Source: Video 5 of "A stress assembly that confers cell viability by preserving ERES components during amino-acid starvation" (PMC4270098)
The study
The authors starve cultured Drosophila S2 cells of amino acids by incubating them in Krebs Ringer Bicarbonate buffer (KRB), and study the cytoplasmic assemblies found in the starved cells, including Stress Granules and assemblies containing endoplasmic reticulum exit site proteins.

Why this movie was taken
It is one of the photobleaching (FRAP) recordings. S2 cells express FMR1-sfGFP (the caption spells it FMP1), a fluorescent RNA-binding protein used to mark Stress Granules, and were starved in KRB for 4 h. Part of one Stress Granule is bleached with a 488 nm laser (100% power, 750 ms). Single greyscale panel, spinning disk microscope; brightness reports FMR1-sfGFP. The bleached region is not marked in the frames, and which bright object was targeted is unsure. Timing is unsure: the caption says every 10 ms for at least 20 s, then every minute; the methods say every 10 ms for 14 s, then every 10 s for 2 min. Playback is 7 frames/s. No clock or scale bar is visible; the green line along the bottom edge is unexplained.

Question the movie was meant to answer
How does FMR1-sfGFP fluorescence in a Stress Granule behave over time after part of it is bleached?

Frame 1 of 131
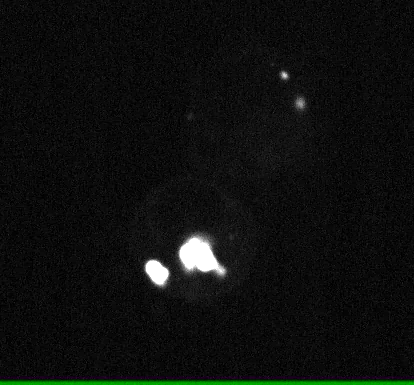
After four hours without amino acids, this S2 cell has gathered most of its visible FMR1-sfGFP into two large cytoplasmic assemblies, one lobed with a small tail and one compact, leaving a cytoplasm so dim that the cell shows only as a faint disc around them. A probable neighbouring cell carries only two small foci and a much fainter third one at its edge, so the amount assembled in the focal plane differs between cells. FMR1 binds mRNA and represses translation. In arsenite- or heat-stressed Drosophila cells, initiation stalls, polysomes fall apart and FMR1 leaves them for Stress Granules (PMC3567066), which are held by many weak RNA and protein contacts. The lobed outline suggests that smaller granules joined without fully rounding up, though a cluster of touching granules would look the same.

Bleaching part of a granule destroys fluorescence there but should leave the protein in place. Signal can return only if unbleached FMR1 moves in, from the rest of the granule or from the sparse cytoplasmic pool. Quick return would mean loose, exchanging contacts; a lasting dark patch would mean FMR1 is held firmly. Neither large granule shows a bleached gap, so this is probably the pre-bleach state, although their display is saturated and could hide a partial loss.

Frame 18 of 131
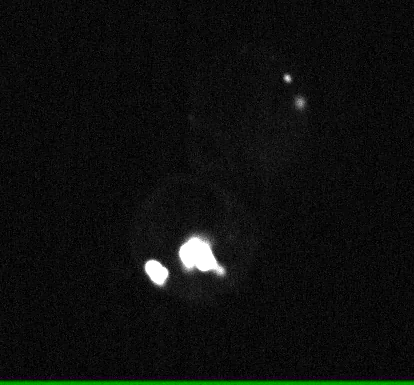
The two large Stress Granules hold their FMR1-sfGFP and their shape, with no bleached gap opening in either, so there is no recovery to judge yet. The bleach has either not happened or is hidden in the saturated interiors. The lobed granule keeps its notch and tail, so it shows no sign of rounding up in this short time, which fits a stiff or slowly relaxing assembly or separate granules in contact.

In the probable neighbouring cell, the sharper small focus moves gradually toward its dimmer partner, which stays put, as do the large granules. Because only one focus moves, stage drift is not the cause. The small assembly is therefore free to move through its surroundings, perhaps carried by local cytoplasmic flow or a motor. The fairly steady direction argues mildly against pure diffusion, but this path is short and its speed cannot be fixed with the timing unsure. The two foci remain separate, so this is approach, not fusion.

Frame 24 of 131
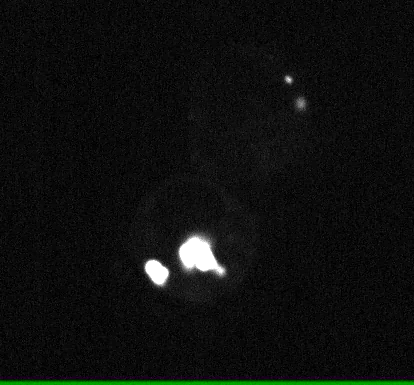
The starved cell keeps its FMR1-sfGFP packed in the same two Stress Granules. Neither granule shows a bleached gap, a change of outline or a gain of signal from the dim cytoplasm, so exchange of FMR1 still cannot be read. The lobed granule keeps its notch and its tail stays attached. Over this short interval there is no visible relaxation or fusion, which still fits either a stiff assembly or separate granules in contact.

In the probable neighbouring cell, the sharper focus keeps moving the same way at about the same pace per frame as before. The gap narrows only a little, because few frames have passed and the partner now edges in nearly the same direction. The persistent heading still fits local cytoplasmic flow or a motor a little better than free diffusion, and the partner's small shift suggests that flow or movement of the cell carries some of it.

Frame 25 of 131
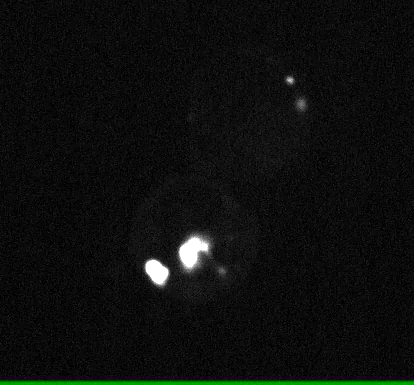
The FMR1-sfGFP in one side of the lobed Stress Granule has just been bleached: between these two frames the lobe beside the tail falls to nearly background, while the rest of the granule and the compact granule stay bright. So abrupt a loss, confined to one patch, fits the laser rather than disassembly. The tail survives as a faint focus almost where it was, which suggests that the darkened lobe is probably still in place, its protein present but no longer fluorescent. The earlier frames were therefore pre-bleach, and the lobed granule is the target.

The bright remainder ends in a fairly steep edge against the dark patch, so unbleached FMR1 has not visibly flooded across by this first view. That argues against very fast mixing, although saturation could hide dimming of the remainder. Refill could now come from this adjoining reservoir if the lobes are continuous, or from the sparse cytoplasmic pool.

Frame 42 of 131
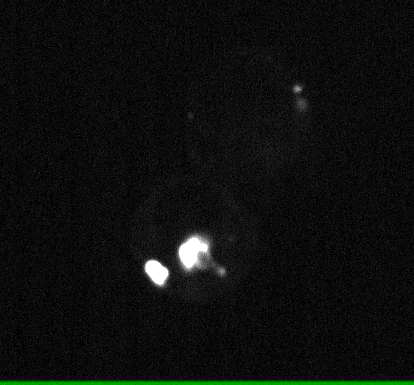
The bleached lobe is starting to regain fluorescence, so some FMR1-sfGFP in this Stress Granule exchanges. The dark patch has filled to a dim grey, and the tail and the bridge leading to it have brightened. Their return in the same positions supports the earlier view that the lobe stayed in place with its fluorophores destroyed.

The gain is largest in the part of the lobe next to the unbleached arm and remainder, whose bright border creeps into the patch. This is what FMR1 spreading from the adjoining reservoir would do, and it suggests that the lobes are continuous. A slightly lower gain in the middle than toward the notch-side margin leaves room for supply from the cytoplasm, though a thicker margin would look the same. The tail, away from the remainder, rises mostly in the first few frames; that could be cytoplasmic supply, or GFP returning from a reversible dark state, as is known from other FRAP work (PMC4169462). Recovery is still far from complete.

In the neighbouring cell, the sharp focus approaches faster than before and now nearly touches its partner. Both foci dim and then only the sharp one brightens again, which suggests movement in depth; they remain distinct.

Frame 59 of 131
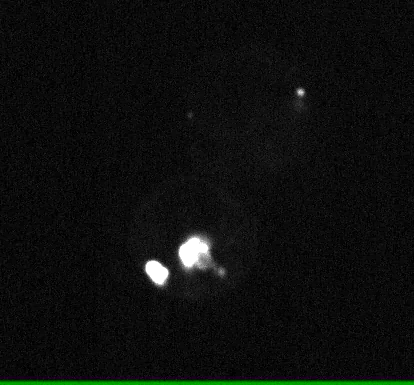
The bleached lobe keeps regaining FMR1-sfGFP slowly: its grey interior is brighter, and the darkest zone has shrunk to a small area in the crook between the arm and the rest of the remainder, yet the lobe is still far dimmer than that remainder. The gain is again largest along the border with the unbleached part, so the bright area extends further into the patch. That fits FMR1 spreading from the adjoining reservoir. The small dark zone has gained signal too; it may have been bleached more deeply or be thinner, so its darkness does not argue against this route. The tail, which the reservoir reaches only through the thin bridge, has gained nothing more since the last frame. Supply from the sparse cytoplasm alone therefore looks slow, although a small change of focus at the tail could mask a gain.

In the neighbouring cell, the sharp focus brightens as its partner fades, and the two remain distinct. Movement in depth, in opposite directions relative to the focal plane, is more likely than transfer of FMR1 between them.

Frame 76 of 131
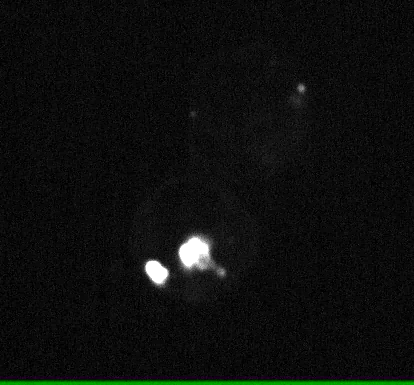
The bleached lobe continues to regain FMR1-sfGFP. Its interior is a brighter, more even grey, the dark zone beside the unbleached remainder has largely filled, and the gain is again strongest just below the unbleached arm. This continues to favour entry from the adjoining reservoir, with the cytoplasm probably adding a smaller share. The arm has thickened slightly and its outer notch has closed, as expected if its partly bleached rim is recovering, though a small tilt or focus change could do the same. The lobe remains well below the remainder and the tail gains little, so exchange is still slow and partial. The unbleached compact granule has dimmed slightly at its edge without moving, probably from imaging bleach or a slow focus change, so the true recovery is a little larger than it looks.

In the neighbouring cell, the two foci shift together by a few pixels, while the faint third focus on the far side moves only slightly and in another direction, and the large granules stay put. This favours movement of the cytoplasm around the pair over separate transport of each focus. The sharp focus dims and the pair stays unfused.

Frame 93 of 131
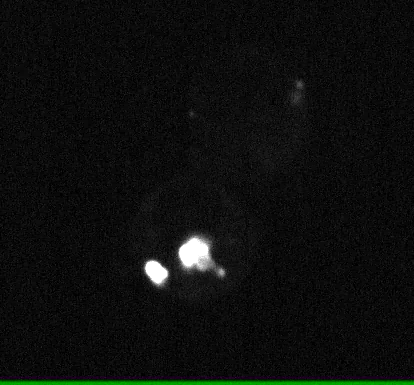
FMR1-sfGFP keeps returning slowly to the bleached lobe, which is now a brighter grey that reads again as a rounded body. The bridge toward the tail and the tail itself have also gained signal, so the tail had not stopped recovering, though a better focus could add to this. The lobe refills within its old outline, so the bleached material is being exchanged in place rather than replaced by a deforming granule.

The lobe is still dimmer than the unbleached remainder, but the steep border seen just after bleaching has become a broad gradient that falls from the remainder across the lobe to the bridge. A front that widens in this way is what slow spreading of FMR1 through a continuous granule would give. It is slow probably because each molecule is repeatedly held by RNA and protein contacts. Recovery has not clearly levelled off, so a slow fraction cannot yet be told from an immobile one.

In the neighbouring cell, the sharp focus fades while its partner becomes a little clearer. This reverses their earlier change and again fits movement in depth; they stay distinct.

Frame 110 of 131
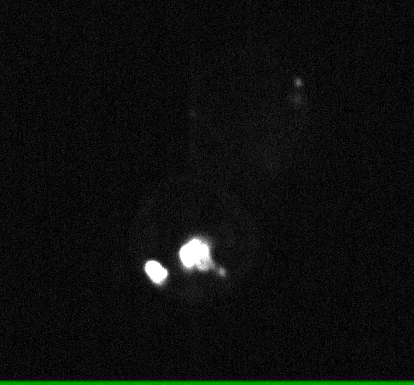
The bleached lobe keeps regaining FMR1-sfGFP, and its boundary with the unbleached remainder is breaking up. The side nearest the remainder has become mottled and locally reaches saturation, while the rest of the lobe and its outer margin brighten by a smaller amount. The tail dims over the same interval, losing most of its recent gain. A lobe that fills while its tail does not again favours FMR1 entering from the adjoining part of the granule, with the cytoplasm contributing less. The tail's rise and fall probably owes something to focus.

The remainder loses brightness along the shoulder facing away from the lobe, and the granule's bright area shifts slightly toward the lobe. FMR1 leaving the remainder would do this, but so would a small tilt or displacement of the whole granule, which would also exaggerate the gain. Recovery remains incomplete without a clear plateau, so slow and immobile fractions still cannot be separated.

In the neighbouring cell, the two foci move apart again, one sharper and the other fainter. Their earlier approach was therefore not a commitment to fusion.

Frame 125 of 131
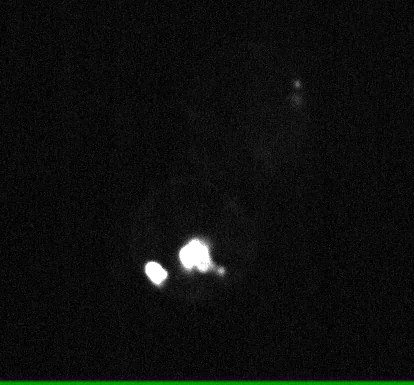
The bleached lobe has regained much more FMR1-sfGFP, nearly all of it in the last frame of the interval. About half of the lobe now reaches display saturation, leaving a mottled, dimmer patch in its interior and a grey shoulder toward the bridge. Until that frame the lobe gained only slightly and the tail dimmed; then lobe, bridge and tail all brighten at once. Exchange itself need not have sped up: both timing accounts describe a switch to longer intervals, so this frame probably follows a longer wait. The slight shift of both granules at the same point fits a time gap, though a focus change may add to the gain.

The lobe's outer margin brightens as well as the side joined to the remainder, and the tail gains. After a longer wait, FMR1 could reach these parts through the lobe and bridge or from the cytoplasm. A largely immobile FMR1 population now looks less likely. The notch persists, so FMR1 exchanges while the assembly keeps its overall form. Saturation hides how complete recovery is.

The neighbouring cell's foci draw slightly closer again but remain separate.

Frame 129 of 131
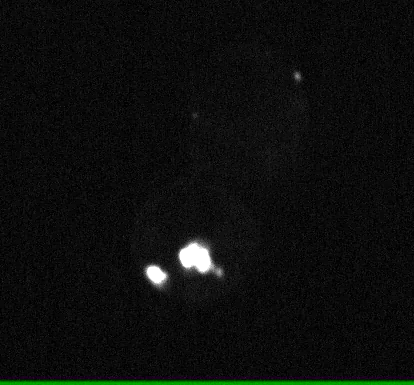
The bleached lobe refills with FMR1-sfGFP to display saturation: its mottled patch closes over the first two frames, and the lobe then looks as bright as the unbleached remainder. The compact granule hardly changes while this happens, so exchange explains the gain better than refocusing, although the lobed granule also tilts or shifts slightly. The bridge and tail brighten but stay below their pre-bleach level, so a deficit is still visible where the display is not saturated; general dimming of the field could account for part of it. At least a sizeable share of FMR1 here is therefore mobile, bound through contacts that release and re-form. The earlier slow, partial refill now looks more like an early stage than a held fraction. Reaching saturation sets only a lower limit, and uncertain timing leaves the rate open.

In the last frame both large granules shrink and the tail dims, while a faint focus near the neighbouring cell sharpens. A shift in focal depth explains these opposite changes better than FMR1 loss or imaging bleach. The notch persists, so molecules turn over without the granule rounding up.

The neighbouring cell's sharp focus moves steadily away as its partner fades from view, again without fusion.

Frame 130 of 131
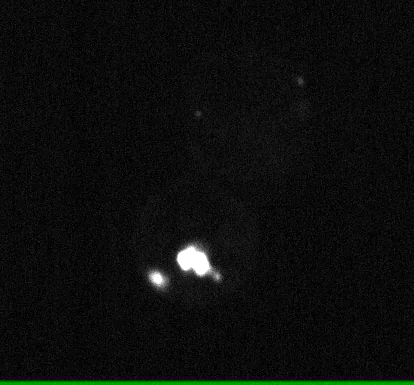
The bleached lobe keeps its regained FMR1-sfGFP: it stays saturated and as bright as the unbleached remainder, while the tail and bridge persist and the notch remains. This supports the view that a sizeable share of FMR1 in this granule turns over within an assembly that holds its form, although saturation still hides any residual deficit in the lobe.

The compact granule, which was not bleached, shrinks to a small bright core with a softer halo and shifts by about a fifth of its width. It is probably moving out of the focal plane, because its edges blur as it shifts; dissolution cannot be excluded, but the lobed granule shows no matching loss. The compact granule is therefore no longer a steady focus reference, so my earlier case against refocusing is somewhat weaker.

The lobed granule and its tail shift together, and most structures share part of this movement, but the compact granule and the neighbouring cell's foci differ in amount and sideways direction. Stage drift alone does not explain this, so cell or cytoplasmic movement probably contributes. The neighbour's sharp focus dims as its partner faintly reappears, still unfused.

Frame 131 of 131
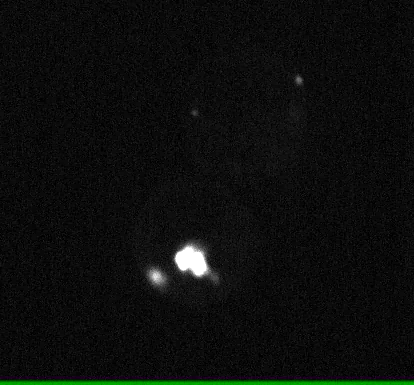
The bleached lobe ends the movie still saturated, as bright as the unbleached remainder. The regained FMR1-sfGFP therefore lasts, and a sizeable share of this granule's FMR1 exchanges, probably through contacts that break and re-form. The granule keeps its notch, and the indentation on its opposite side looks slightly sharper, so turnover has not rounded it up. Saturation and uncertain timing still prevent a recovery fraction or rate from being read.

The compact granule loses its saturated core and becomes a soft, dimmer body, and the tail fades to a blur, while the neighbouring cell's sharp focus brightens. Opposite changes with blurring edges fit movement in depth better than granule dissolution or imaging bleach, though real loss from the compact granule cannot be ruled out.

The lobed granule, its tail and the neighbour's foci now shift in roughly the same direction, so drift of the whole field probably contributes more than I allowed in my last note.

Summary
After four hours without amino acids, this S2 cell keeps most of its visible FMR1-sfGFP in two large Stress Granules within a dim cytoplasm. In arsenite- or heat-stressed Drosophila cells, FMR1 leaves dissociating polysomes for such granules (PMC3567066). Both granules stay stable through frame 24. By frame 25 the laser has darkened one lobe of the lobed granule and most of its tail. FMR1 returns gradually, with the gain largest beside the unbleached remainder, so the steep border broadens into a gradient by frame 93. The lobe is mottled by frame 110, changes little to frame 124, then brightens in one step at frame 125 and is saturated like the remainder from about frame 127 to 131. Bleached protein is therefore replaced in place, probably mainly from the adjoining granule with some from the cytoplasm. The granule keeps its notch. Late focus or position shifts blur the compact granule and tail. Seconds cannot be assigned: 131 frames at 10 ms would last only 1.3 s, so frames were probably omitted or the interval is misstated. The movie looks like 24 pre-bleach frames, 100 closely spaced ones and, from frame 125, seven widely spaced ones; a step falls at the same frame in the study's movie of a wholly bleached granule.

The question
FMR1-sfGFP fluorescence falls abruptly in the bleached part, then returns gradually until the lobe looks as bright as the rest. The movie answers this partly. By frame 124 the bleached area has regained about 60% of its displayed loss. The companion granule, bleached entirely, regains only about 12% by the same frame and about 29% by its last frame. Both values are upper limits, because the granules were saturated before bleaching, and focus shifts in both movies add uncertainty. The difference suggests that FMR1 moves within a granule faster than it is supplied from the cytoplasm. At least a sizeable share of FMR1 here is exchangeable, possibly most, but reaching saturation sets only a lower limit; the bridge and tail, where the display is not saturated, stay below their pre-bleach level at frame 128. The unbleached compact granule also dims at its edge by about a quarter by frame 124, from imaging bleach or focus, so some recovery is masked. No half-time or mobile fraction can be read. For comparison, FMR1 in wholly bleached arsenite-induced granules of Schneider cells recovered to 55% in 140 s (PMC3567066). This is one granule.

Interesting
1. The granule keeps its notch while its FMR1 turns over. FMR1 may be a mobile client on a slower scaffold, as in mammalian and yeast granules with stable cores and a looser shell (PMC5014549), or two granules may simply touch, though the gradient of refill argues for continuity. Persistence is clear, but the movie may be too short to show relaxation; the cause is a guess. Unsaturated 3D imaging, with FRAP of other granule proteins and labelled mRNA, could test this.

2. The tail, joined to the granule only by a thin bridge, regains about 18% of its displayed loss by frame 124, closer to the wholly bleached companion than to its own lobe, and then rises sharply in frames 125 to 128. Nearness to an unbleached reservoir may therefore set the pace. Confidence is moderate to low, because focus, glow, uneven bleaching and reversible dark states of GFP (PMC4169462) could contribute. Bleaching a whole granule versus half in the same cell, or repeatedly bleaching the cytoplasm while watching recovery, would separate the routes.

3. In the probable neighbouring cell, two small foci nearly touch and then separate without visible fusion. They may resist coalescence, or pass at different depths, as their opposite brightness changes suggest. Confidence in fusion resistance is low. Fast 3D tracking, with and without microtubule depolymerisation, would test whether they truly meet and what moves them.

